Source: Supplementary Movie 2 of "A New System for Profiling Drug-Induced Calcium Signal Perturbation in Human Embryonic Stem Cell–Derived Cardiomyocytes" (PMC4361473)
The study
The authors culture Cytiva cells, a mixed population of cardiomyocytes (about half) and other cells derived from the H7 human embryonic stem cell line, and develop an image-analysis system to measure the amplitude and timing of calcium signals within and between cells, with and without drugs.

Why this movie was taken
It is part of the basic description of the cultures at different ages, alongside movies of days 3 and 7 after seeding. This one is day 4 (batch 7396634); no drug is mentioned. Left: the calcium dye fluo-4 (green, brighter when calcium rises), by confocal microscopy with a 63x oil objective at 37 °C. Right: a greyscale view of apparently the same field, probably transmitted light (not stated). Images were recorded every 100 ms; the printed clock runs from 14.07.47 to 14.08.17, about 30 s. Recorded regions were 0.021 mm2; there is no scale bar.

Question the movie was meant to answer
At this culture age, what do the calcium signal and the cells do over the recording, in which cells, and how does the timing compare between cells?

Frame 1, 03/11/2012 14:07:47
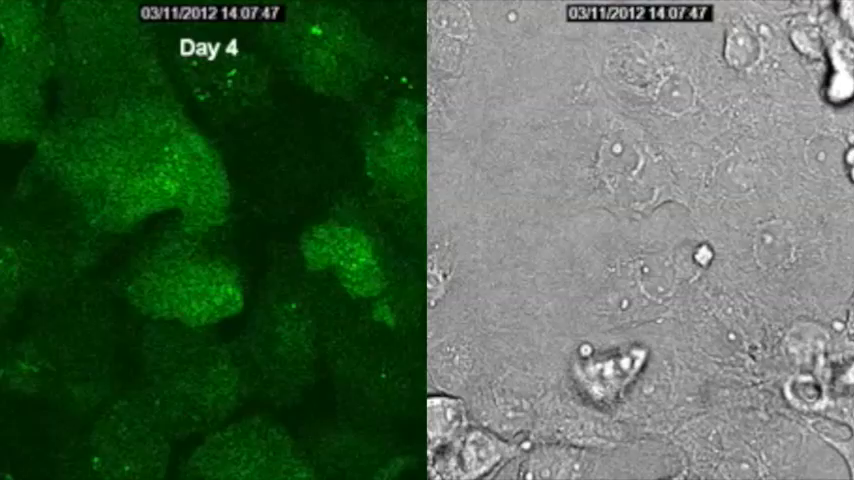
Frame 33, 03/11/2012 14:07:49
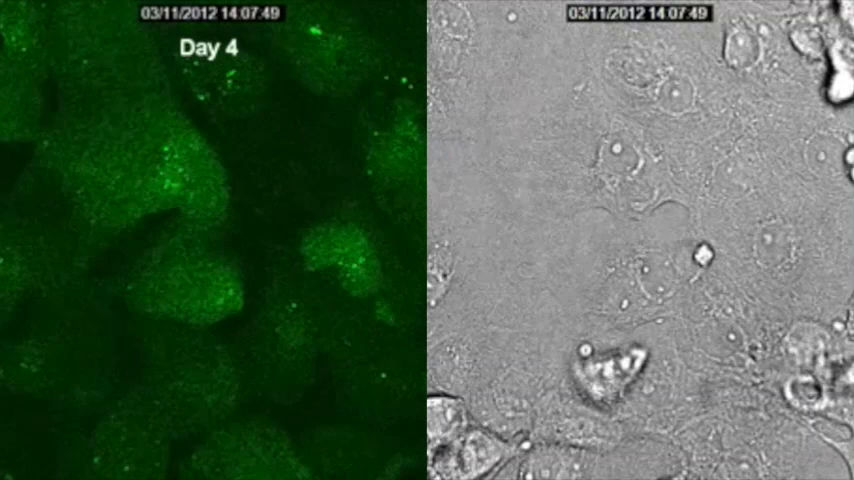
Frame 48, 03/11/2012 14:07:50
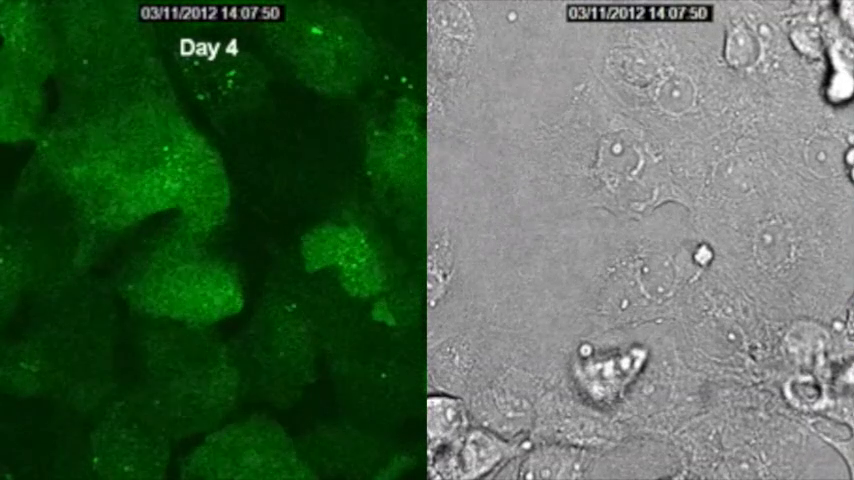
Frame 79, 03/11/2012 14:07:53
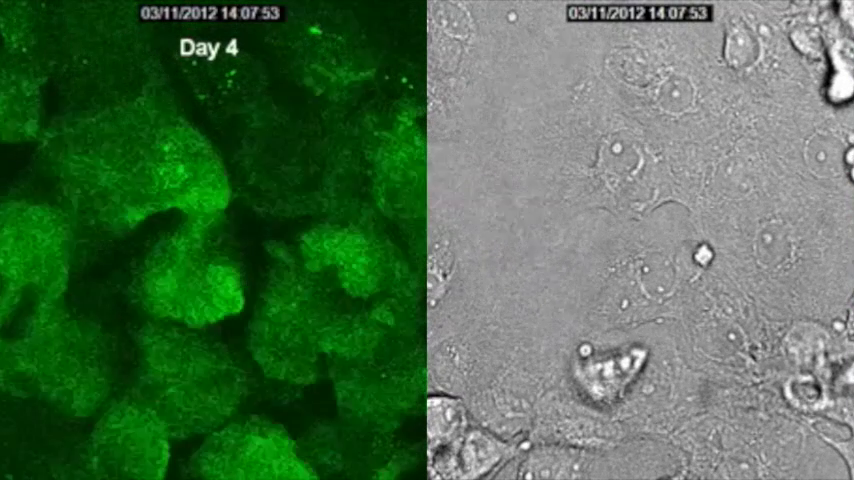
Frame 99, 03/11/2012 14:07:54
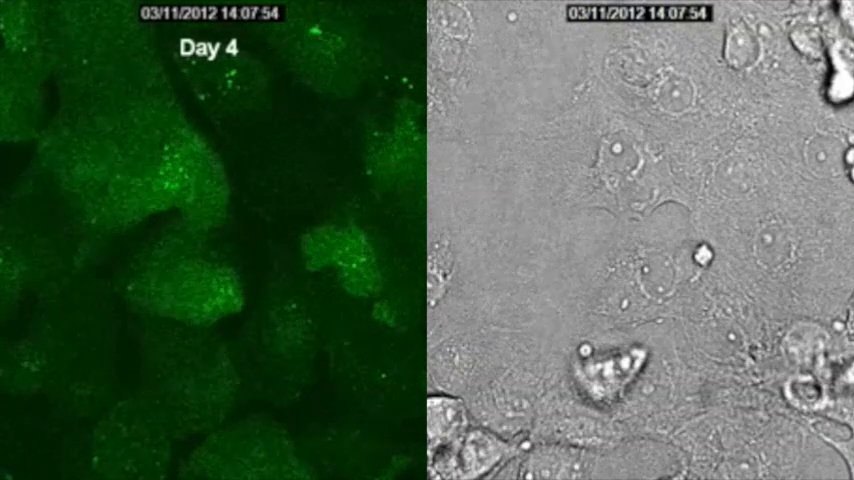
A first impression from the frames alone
Beat intervals look grouped: a long pause recurs every four to five beats, often after shortening intervals. The summary calls the interval variation trendless. My reading of the 19 kymograph onsets gives intervals of roughly 1.7, 1.5, 1.5, 1.4, 1.6, 1.6, 1.5, 1.5, 1.9, 1.5, 1.5, 1.5, 1.9, 1.5, 1.5, 1.4, 1.2, 1.8 s. The long ones recur about every 6 to 7 s, and the last group shortens steadily before its pause. Shortening followed by a pause shorter than two short intervals is the textbook signature of Wenckebach-type block. Here a faster source outside the field, near 1.25 s if each group drops one beat, would drive this sheet through a weak junction. That period is inference. Other candidates are slow modulation of the pacemaker or chance, because there are only about four groups and timing is good to about 0.1 s.

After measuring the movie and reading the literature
Uneven heartbeats with possible grouping; block unproven
In one day-4 recording the heart-cell sheet beats unevenly, with longer gaps every four or five beats, but 18 intervals are too few to establish a repeating rhythm, and nothing measured points specifically to a hidden faster pacemaker whose beats are blocked.

First, what is missing: the source of the beat is outside what this movie can show, and there is one day-4 field of 30 s. Whether beats are blocked is therefore untested directly.

The first reader saw a long pause every four to five beats, often after shortening intervals, and suggested Wenckebach-type block from a faster hidden source.

The intervals are real. After removing duplicated frames, I timed 19 beats from upstrokes and scan-line edges. The 18 intervals run from 1.19 to 1.91 s. The two halves of the field agree to 8 ms, and 187 of 188 tiles share the sequence. The sheet beats as one, unevenly.

Whether pauses are grouped is less clear. The five longest intervals are spaced 4, 4, 4 and 5 beats, but only 2 of 4 groups shorten strictly and 1 does not shorten. The shuffled autocorrelation test the reader asked for is negative: p=0.11 at lag 4 and p=0.59 over lags 2-8. That test is weak, finding simulated perfect block only 53% of the time. A test built around the claimed pattern gives p about 0.01, but it was designed after seeing the pattern. I call grouping suggestive.

The block explanation fits poorly. A steady driver fitted to post-pause beats has a 1.256 s period, yet one interval is 1.19 s. Group by group it would run from 1.20 to 1.28 s. Delay would have to grow by half a second or more, which I judge very long. After subtracting beat-locked signal, neither calcium nor tissue motion stands out near 0.8 Hz, while small injected twitches did. A remote, irregular driver is not excluded.

Simple pacemaker variability explains more, though it is inferred. The one day-7 movie is regular (CV at most 3.4% against 11%) and ungrouped (targeted test p=0.33); day 3 does not beat. The paper reports the same fall in temporal heterogeneity. Its Fig. 2A day-4 trace appears to be the first 20 s of this movie, since intervals read from it follow ours in order (r=0.85). The longer gaps are thus already plotted; their order is not discussed.

Beat rate variability is known in human ES-derived cardiomyocytes, pacemaker sites relocate in similar cultures, and shortening then pause is known clinically. What would be new, grouped pauses in such a sheet, rests on four groups. Several minutes of recording over a wide field or electrode array would decide it.

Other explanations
1. Wenckebach-type exit block from a faster source, about 10%.
For: pauses are shorter than twice the shortest interval; 3 of 4 groups shorten at least nearly; post-pause beats fit a 1.256 s clock better than shuffles, p=0.023, partly a consequence of even spacing; targeted grouping p about 0.01.
Against: 1 of 18 intervals (1.19 s) is shorter than that driver period, not allowed with a steady driver and lengthening delays; 1 of 4 groups does not shorten; the implied driver period varies, 1.204, 1.283, 1.284, 1.228 s, and post-pause beats miss the clock by up to 0.16 s (rms 0.10 s) against about 0.01 s timing error, so the driver must itself be irregular; delay must grow by about 0.5-0.8 s within a group, very long for a junction (general knowledge, not measured).
Nearly neutral: no motion or calcium signal stands out at 0.74-0.86 Hz after the beat-locked part is removed, although added twitches of 5% (motion) and 2% (calcium) raised that band. This speaks only about a driver visible in, or tugging on, this field.

2. Slow modulation of the pacemaker over 6-7 s, about 10%. For: sawtooth. Against: no spectral peak (p=0.68), only four cycles.

3. Two interacting pacemakers, or an early beat then a compensating pause at the end, about 10%. For: 1.19+1.72=2.91 s, near two preceding intervals, 2.98 s. Against: no sign of a changed activation order, but conduction is too fast to judge here.

4. Timing or frame artefact, under 2%: checks.

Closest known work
Nearest: PMC4361473 (source, opened): appears to plot the same trace and quantifies interval variability; does not discuss order.
PMC6773847 (opened, passages): human ES and iPS cardiomyocytes show spontaneous beat rate variability, mostly ellipsoid Poincaré plots. Same: variability without drugs. Differs: electrode arrays on embryoid bodies; no grouped pauses in the passages read.
PMC8920264 (opened, passages): the pacemaker region relocates across beats in 2D stem-cell cardiomyocyte cultures; a possible source of irregularity, which this small field cannot locate.
PMC12905712 (opened): clinical sinoatrial Wenckebach, the claimed pattern, in a patient ECG.
PMC8178324 (abstract opening only): interbeat intervals in hES cardiomyocyte clusters.
Left as new: only the post hoc 4, 4, 4, 5 spacing of pauses in one field. None of my searches (titles and abstracts only) returned spontaneous Wenckebach-type grouping in such a sheet.

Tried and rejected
Duplicate, looped or spliced frames: duplicates removed, intervals stand.
Quantised onsets: three fits agree within about 0.03 s.
A small hidden calcium event in the pauses: decay smooth in 4 of 5 (residual rms about 0.1 grey level; beats 39-46 or more); the fifth fit includes the next upstroke and is unusable.
Transient shape announcing a pause: width against following interval r=-0.01. Mean calcium residuals before pauses lie within ordinary scatter; mean motion residuals are slightly higher (0.30 against 0.26, about one SD), not pursued.
Driver-locked signal in the field: none above background, with injected controls.
Restitution: longer intervals give a lower trough (r=-0.80) and wider transient (r=0.66), as expected.
Autocorrelation as a decisive negative: rejected after simulation, power 53% or less.

